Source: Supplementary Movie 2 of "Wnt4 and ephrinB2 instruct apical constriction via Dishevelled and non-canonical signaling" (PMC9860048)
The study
The authors use Xenopus laevis embryos to study the signals that control apical constriction (narrowing of the outer face of cells) while the neural plate folds into the neural tube. They test the transmembrane protein ephrinB2, the receptor Ror2 and other candidate partners.

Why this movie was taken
It tests loss of ephrinB2 or Ror2 by CRISPR/Cas9, a method independent of the morpholino knockdowns used elsewhere in the study. Cas9 protein, alone or with a guide RNA (sgRNA), was injected at the one-cell stage, and the injected (F0) embryos themselves were filmed. Three whole embryos are shown side by side: left, Cas9 alone (control); middle, Cas9 + ephrinB2-sgRNA; right, Cas9 + Ror2-sgRNA. There is no fluorescent marker; colours are the embryos' natural appearance. The drawings above are a fixed scheme of the injection and of stages 1, 13, 14 and 17, not data. Filmed from stage 13 to 20, one frame per 10 min; no clock is printed. Scale bars 500 µm (printed as "500mm" in the supplement, presumably a typing error).

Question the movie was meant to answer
How does neural tube closure proceed in embryos targeted for ephrinB2 or Ror2, compared with the Cas9-alone control?

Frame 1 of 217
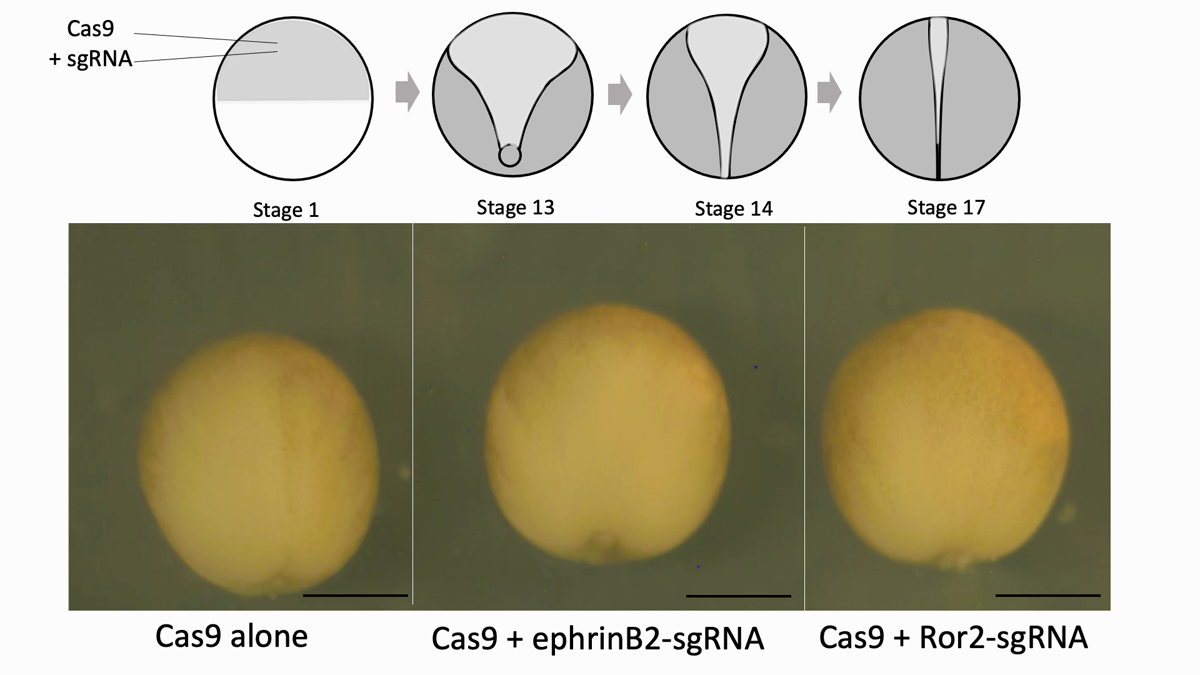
These are three Xenopus embryos at the start of neurulation, seen from the dorsal side, with the nearly closed blastopore marking the posterior end. The neural plate is the epithelial sheet that will become brain and spinal cord. Normally its cells intercalate toward the midline, lengthening and narrowing the plate, while actomyosin contracts the apical faces of cells, most strongly at hinge regions. The cells become wedge-shaped, the sheet bends, and the neural folds rise and meet. Constriction also packs cortical pigment into a smaller surface, so bending regions tend to darken, a useful natural readout here.

The experiment asks whether closure still proceeds when ephrinB2 or Ror2, a Wnt5a receptor, is targeted. F0 embryos are usually mosaic for Cas9 edits, and maternal product may persist, so any defect could be partial. Cas9 alone controls for injection and the nuclease.

At this point all three plates are open, broad and smooth, without distinct raised folds. The control has a faint darker line along its dorsal axis, probably the midline groove; it is not evident in the other two, but tilt or slight staging differences could explain that. All three have a posterior blastopore notch, so gastrulation has at least largely completed in both targeted embryos, and no closure defect can yet be judged.

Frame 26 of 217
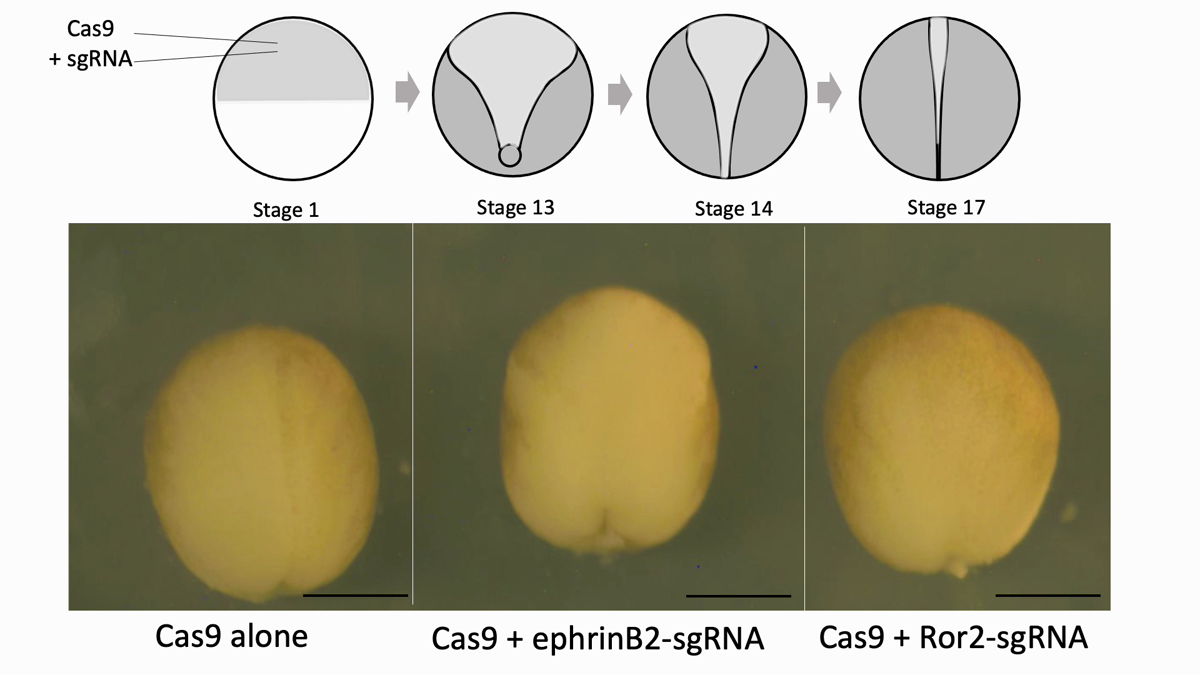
The embryos are lengthening and narrowing along the body axis, consistent with convergent extension in the neural plate and the mesoderm beneath it. The ephrinB2-targeted embryo changes most. It narrows from about 1.2 to just over 1.0 mm, mainly in the first half hour, and its outline gains anterior shoulders with shallow flank indentations, probably where the plate borders begin to rise. The control and Ror2-targeted embryos become only slightly more oval. Targeting ephrinB2 has therefore not blocked this early reshaping, although a change in tilt could exaggerate the difference.

At the ephrinB2 embryo's posterior end, a pale plug shows in the blastopore, then a dark midline cleft appears in front of it and persists. The Ror2-targeted embryo keeps a small protruding plug that was there at the start. The control also began with a smaller pale spot in its blastopore, and a tiny pale point still protrudes there. Blastopore closure was therefore probably still finishing in all three, and a plug at this stage is not in itself a sign of targeting.

The control keeps its dorsal line, which runs back to the blastopore notch as a midline groove should. All three plates remain broadly open, so the hinge bending and fold apposition that apical constriction supports cannot yet be compared.

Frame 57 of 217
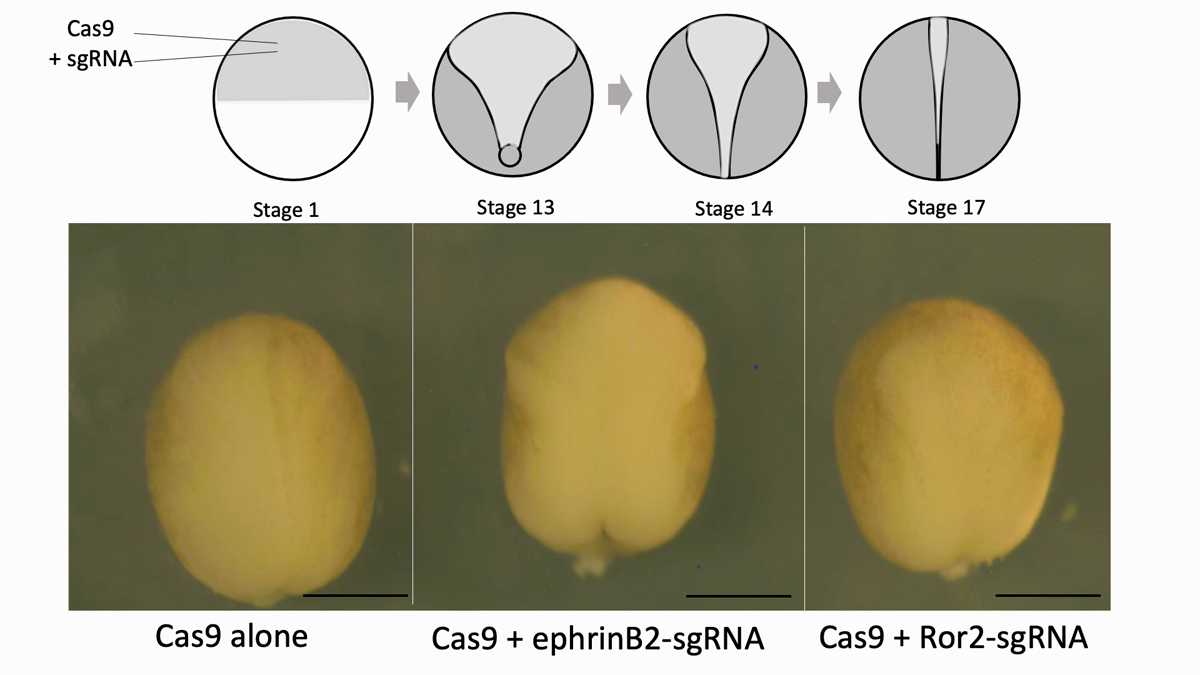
The embryos continue to elongate while the neural plate separates visibly from the flank epidermis. The control lengthens by about 7% and narrows slightly, its paler plate now contrasting with pigmented flanks. The Ror2-targeted embryo gains a curved anterolateral plate border and a more angular shoulder. In the ephrinB2-targeted embryo, the flank notches behind the anterior shoulders deepen and darker epidermis shows beside the plate. Early border shaping therefore proceeds in both targeted embryos, probably through a mix of convergence and initial fold elevation, although residual protein could be supporting it.

The ephrinB2-targeted embryo's posterior cleft opens into a broader notch as its pale plug moves outward and becomes two-lobed. This looks like yolky cells being extruded rather than internalised. The Ror2-targeted embryo keeps a smaller plug, and even the control's posterior tip now pushes out a low pale bump. Some extrusion therefore occurs without targeting, and only its larger amount in the ephrinB2-targeted embryo might be an effect of the edit.

No embryo has apposed folds or a strong pigmented hinge line, so apical constriction still cannot be compared.

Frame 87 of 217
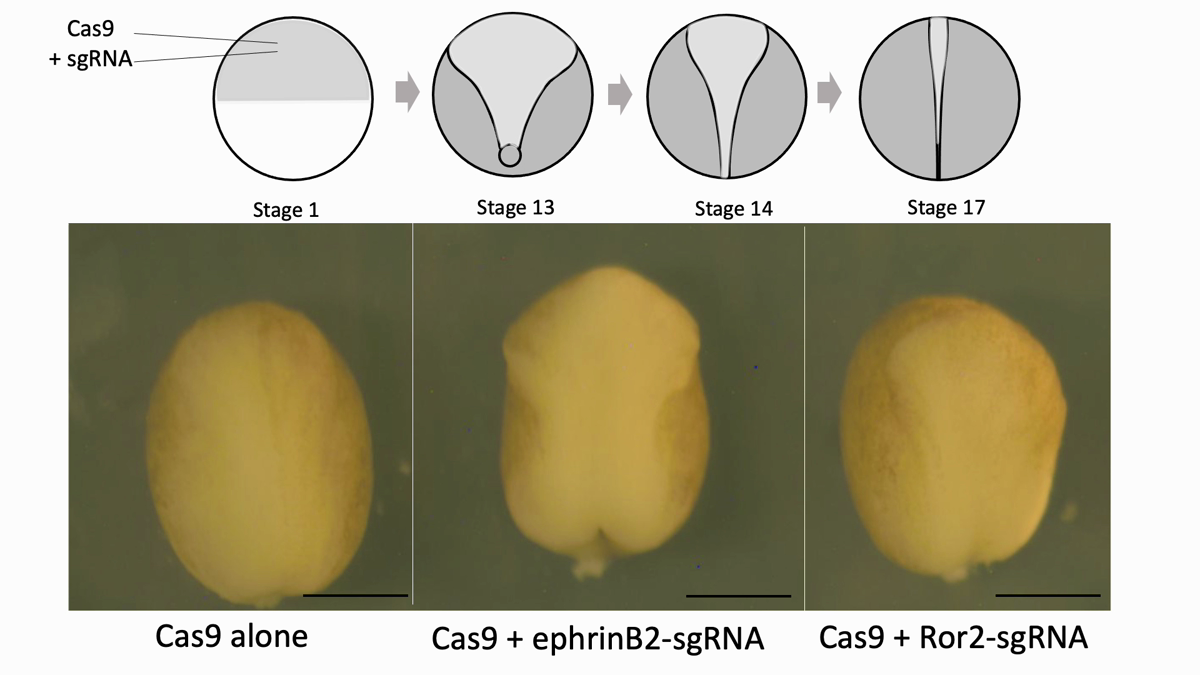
The neural plate is narrowing through the trunk while staying broad at the head, taking on the keyhole outline of an early neurula. This is clearest in the ephrinB2-targeted embryo, where the pale plate gains a distinct waist, about 0.47 mm wide, between pigmented flanks and behind the still-wide shoulders as the body lengthens slightly. The Ror2-targeted embryo's anterior plate border sharpens and its trunk plate also narrows. The control elongates modestly, with blurrier plate borders.

Cell intercalation toward the midline probably drives most of this. In other Xenopus embryos intercalation is confined to the posterior plate, which lengthens and narrows while the head plate keeps its shape, and the epidermis follows passively (PMC9340557). The keyhole shape fits that division of labour. Neither targeting has therefore abolished convergence, though residual protein is possible.

The ephrinB2-targeted embryo's extruded plug and posterior notch persist, so that end is not visibly resolving. The control's posterior end also carries a small pale plug. Its dorsal line persists, with darker tissue along the side facing the tilted flank; because the line could be followed back to the blastopore earlier, it is still best read as the midline groove.

All plates remain open, so an apical constriction defect still cannot be distinguished.

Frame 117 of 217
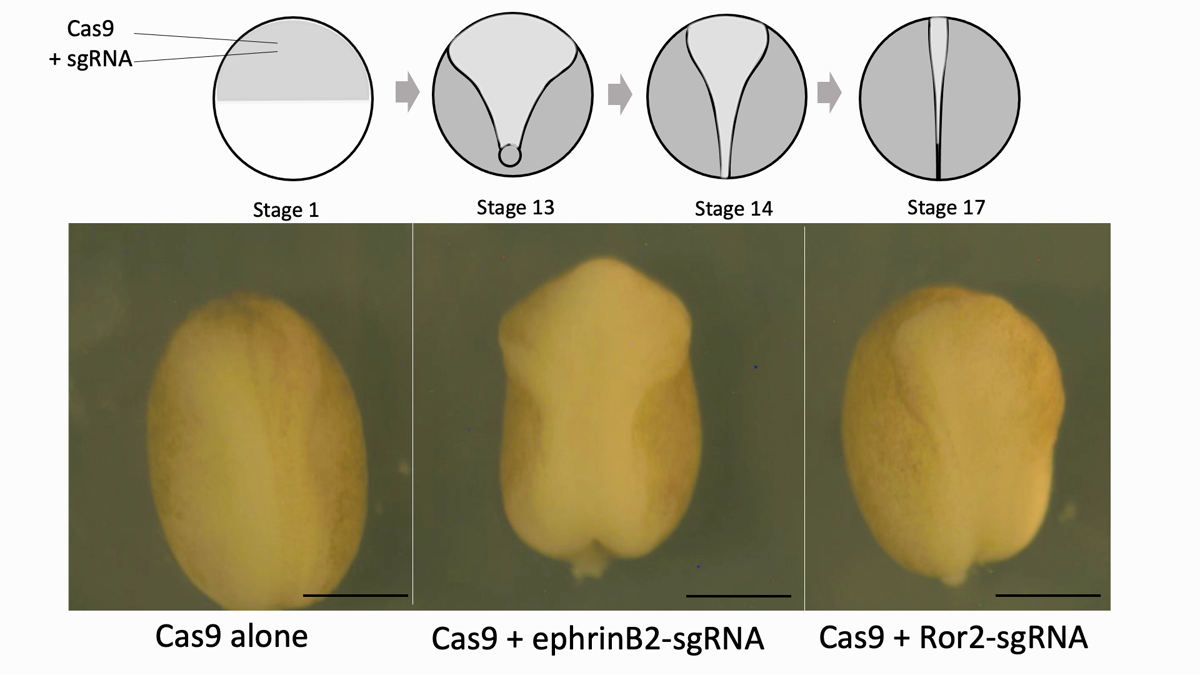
The neural plate borders are drawing closer as early fold relief becomes clearer. In the ephrinB2-targeted embryo, the trunk waist tightens from about 0.47 to 0.37 mm in 70 minutes while the body lengthens slightly and the head plate stays broad. Pigmented flank epidermis gains visibly on one side and hardly on the other, so the embryo is probably starting to roll as its plate narrows. Convergence therefore continues, but its pale plate shows no dark midline furrow or obvious hinge, and the posterior notch and plug remain.

The Ror2-targeted embryo gains a thin, dark crease along one plate border, curving from head to trunk. This probably marks a rising fold, where constricting cells may be concentrating pigment, although shadow could contribute; it suggests bending is not abolished there.

The control narrows a little and lengthens until its posterior end crosses the edge of the view. Its midline groove sharpens between paler tissue and the newly distinct flank border, and late in the interval a first smudge of pigment appears at the anterior end of its plate. This may be the earliest sign of apical constriction there; neither targeted embryo shows it.

No folds have met. The ephrinB2 plate's flatness could reflect weak apical constriction or delay, but later apposition is the real test.

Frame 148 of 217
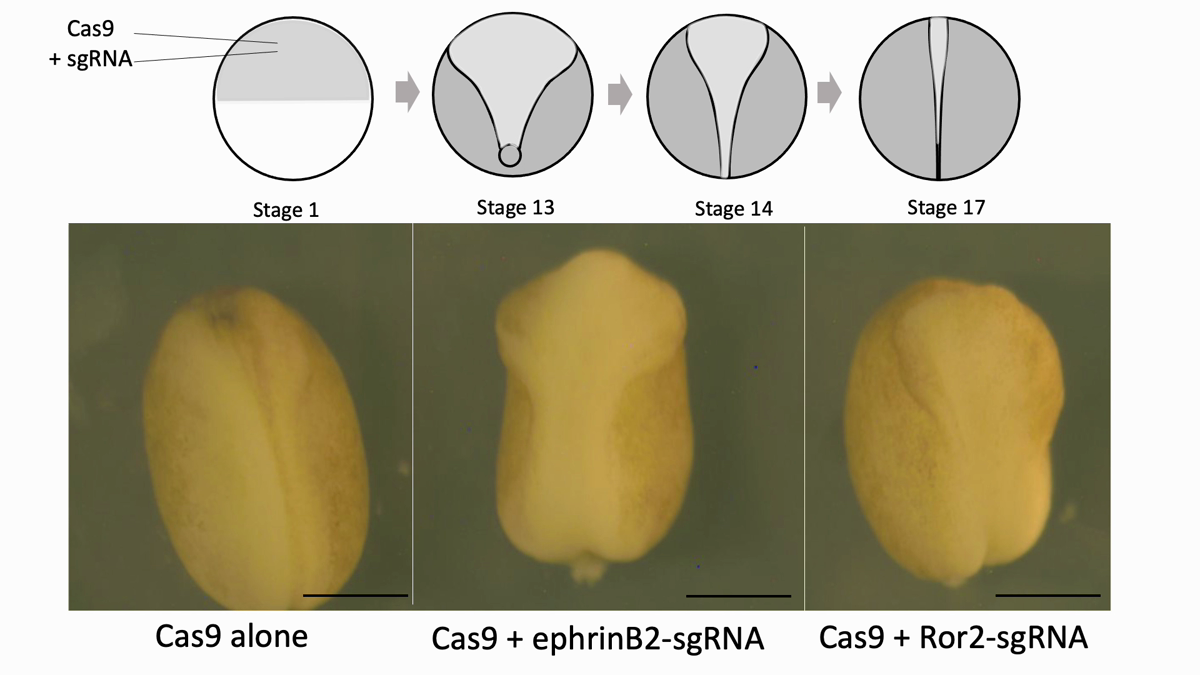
The control is now bending its neural plate. Its midline groove deepens steadily into a long crease flanked by raised tissue, and the anterior smudge grows into a dark patch by the middle of the interval, then holds. Toward the head two fold edges diverge from the crease, leaving a V of head plate open around the patch. All this fits apical constriction: actomyosin shrinks the outer cell faces, concentrating pigment and wedging the cells so that the sheet folds. Shadow in the crease may add to the darkness.

The ephrinB2-targeted embryo still lengthens slightly and its shoulders stand out more. Its waist keeps narrowing, from about 0.37 to 0.31 mm, though roll may exaggerate this, yet its pale plate stays flat, without a midline furrow or a distinct pigmented hinge. In other Xenopus embryos convergence gives way to plate-wide constriction, and it continues for longer when constriction is blocked by Shroom3 knockdown (PMC9340557). Narrowing without visible bending resembles that, which strengthens the case for weak constriction, though delay is still possible. The posterior notch becomes shallower, though the plug remains.

The Ror2-targeted embryo's border crease and flank indentation sharpen and its posterior plug shrinks, so some bending probably continues, but its plate remains wide anteriorly.

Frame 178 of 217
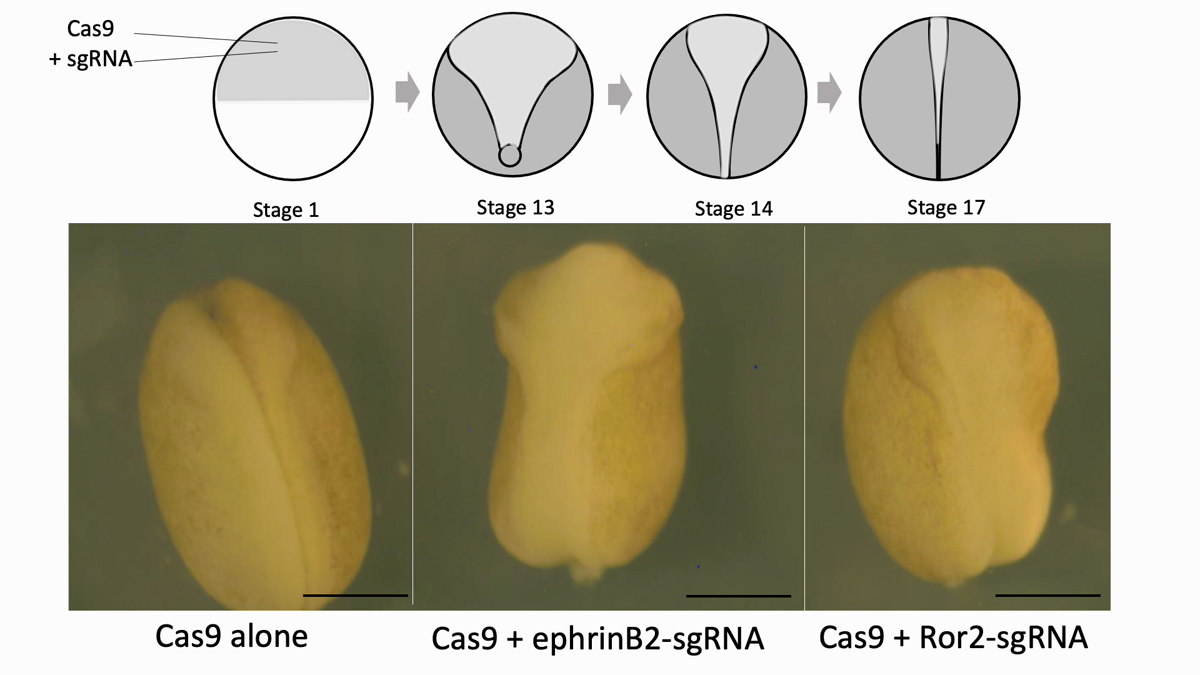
The control is bringing its neural folds together. The broad dark patch at its anterior end shrinks to a small pit as the V of open head plate narrows between two raised lips, while the dorsal crease tightens into a thin, continuous line. This fits pigment-rich, apically constricted plate cells being carried inward as the folds close over them: the midline groove is becoming the seam between apposing folds. Fusion itself cannot be resolved.

The ephrinB2-targeted plate stays pale and open, without a midline furrow. A thin pigmented crease does sharpen along its border beneath one anterior shoulder, so some local bending or buckling now occurs at the edge. Pigmented epidermis shows more on one flank and less on the other, so the embryo has probably rolled further, though the trunk plate may also narrow a little.

The Ror2-targeted embryo lengthens slightly, and the ridge along its visible plate border becomes better defined and more pigmented, but its folds remain far apart at the head.

Both targeted embryos now lag clearly behind the control in closure despite continued elongation or narrowing. This is consistent with impaired bending, but the visible surface cannot separate weak constriction from general delay.

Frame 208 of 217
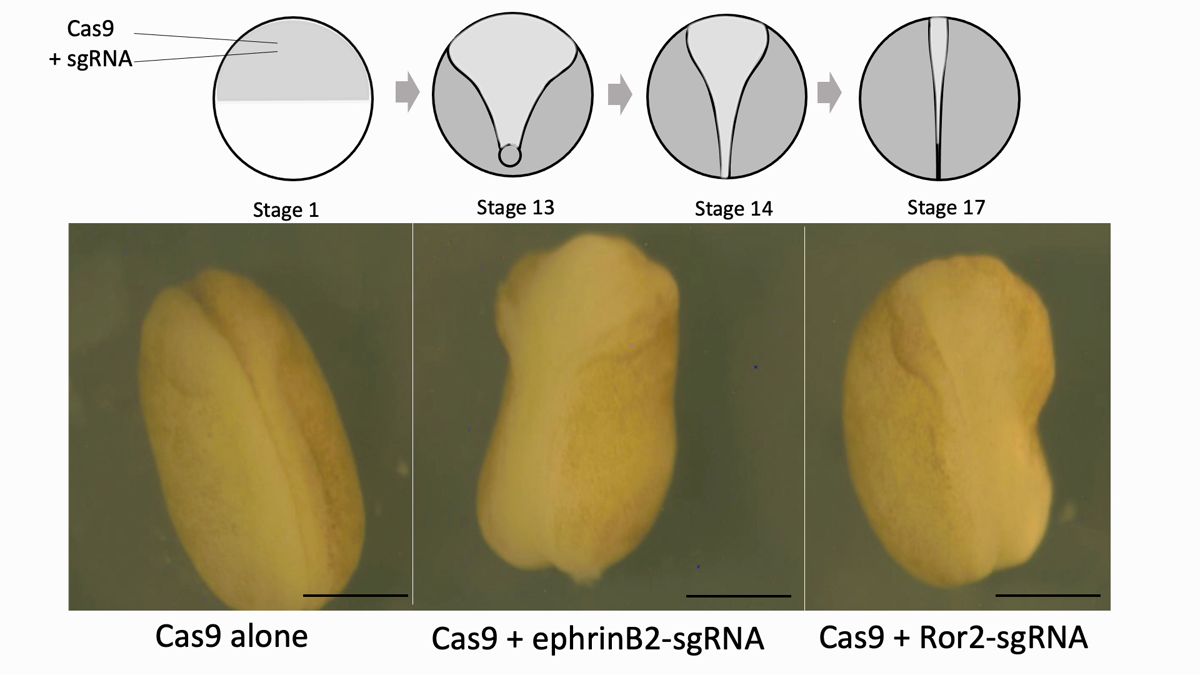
The control is completing the visible part of neural tube closure. Its anterior pigmented pit disappears from view early in the interval, leaving a notch that runs into the dorsal seam, so the folds have probably met over the last exposed, constricted plate cells. Along the trunk the seam then softens and pales, as expected if epidermis is joining across it, while at the head a clear groove remains. Closure of the surface therefore seems further along in the trunk than at the head, though fusion cannot be resolved. The body also narrows slightly.

The ephrinB2-targeted embryo lengthens and curves, but its plate stays exposed from head to tail. The border crease beneath one anterior shoulder becomes more wrinkled without growing darker. Local bending there is likely, perhaps from residual protein or unedited cells, although crowding between plate and epidermis could also buckle it.

The Ror2-targeted embryo deepens its flank indentation and keeps its opposite border crease, yet its head plate remains wide. Its posterior plug is no longer visible by the end, so a persisting plug is not what holds these folds apart.

Continued shape change without fold apposition makes simple developmental arrest unlikely in both, but slow closure remains possible.

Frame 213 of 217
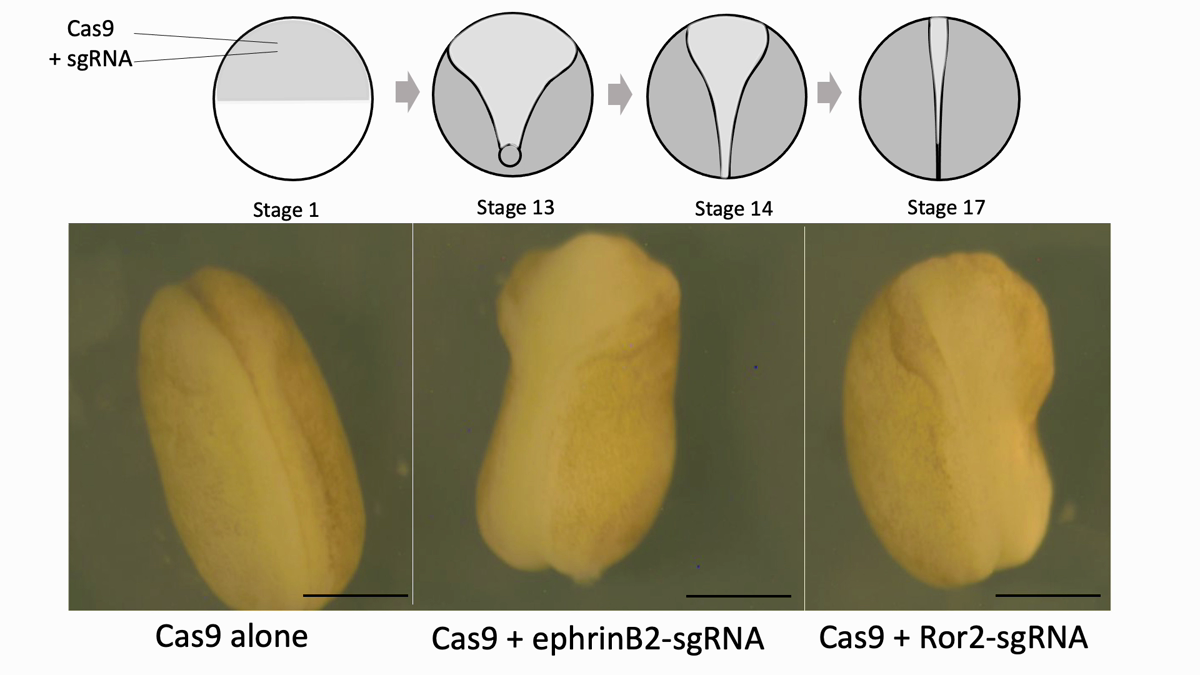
The embryos change only slightly, as expected for a single 10-minute step, and the difference in closure persists. The control keeps its folds together along the dorsal seam, which pales a little more in the trunk while the notch and groove remain at the head. This is expected once the constricted plate cells are covered and the remaining work is mainly fusion and epidermal joining, which surface views cannot show.

Both targeted embryos still have an exposed plate. The Ror2-targeted embryo extends very slightly at the head and keeps its pigmented border crease, but this fold comes no nearer the opposite side. The ephrinB2-targeted embryo also keeps its crease under one anterior shoulder, without a midline furrow or fold apposition. Local bending at a border is therefore not enough to close the plate, probably because constriction is too weak or patchy across it, though incomplete convergence could contribute. In mouse, scattered cells lacking the polarity protein Vangl2 stop normal neighbours from constricting (PMC7895924), so a mosaic edit might have a wide effect, if these edits act in the same way. The embryos are still moving at their usual rate, so this step cannot distinguish a lasting block from slow closure.

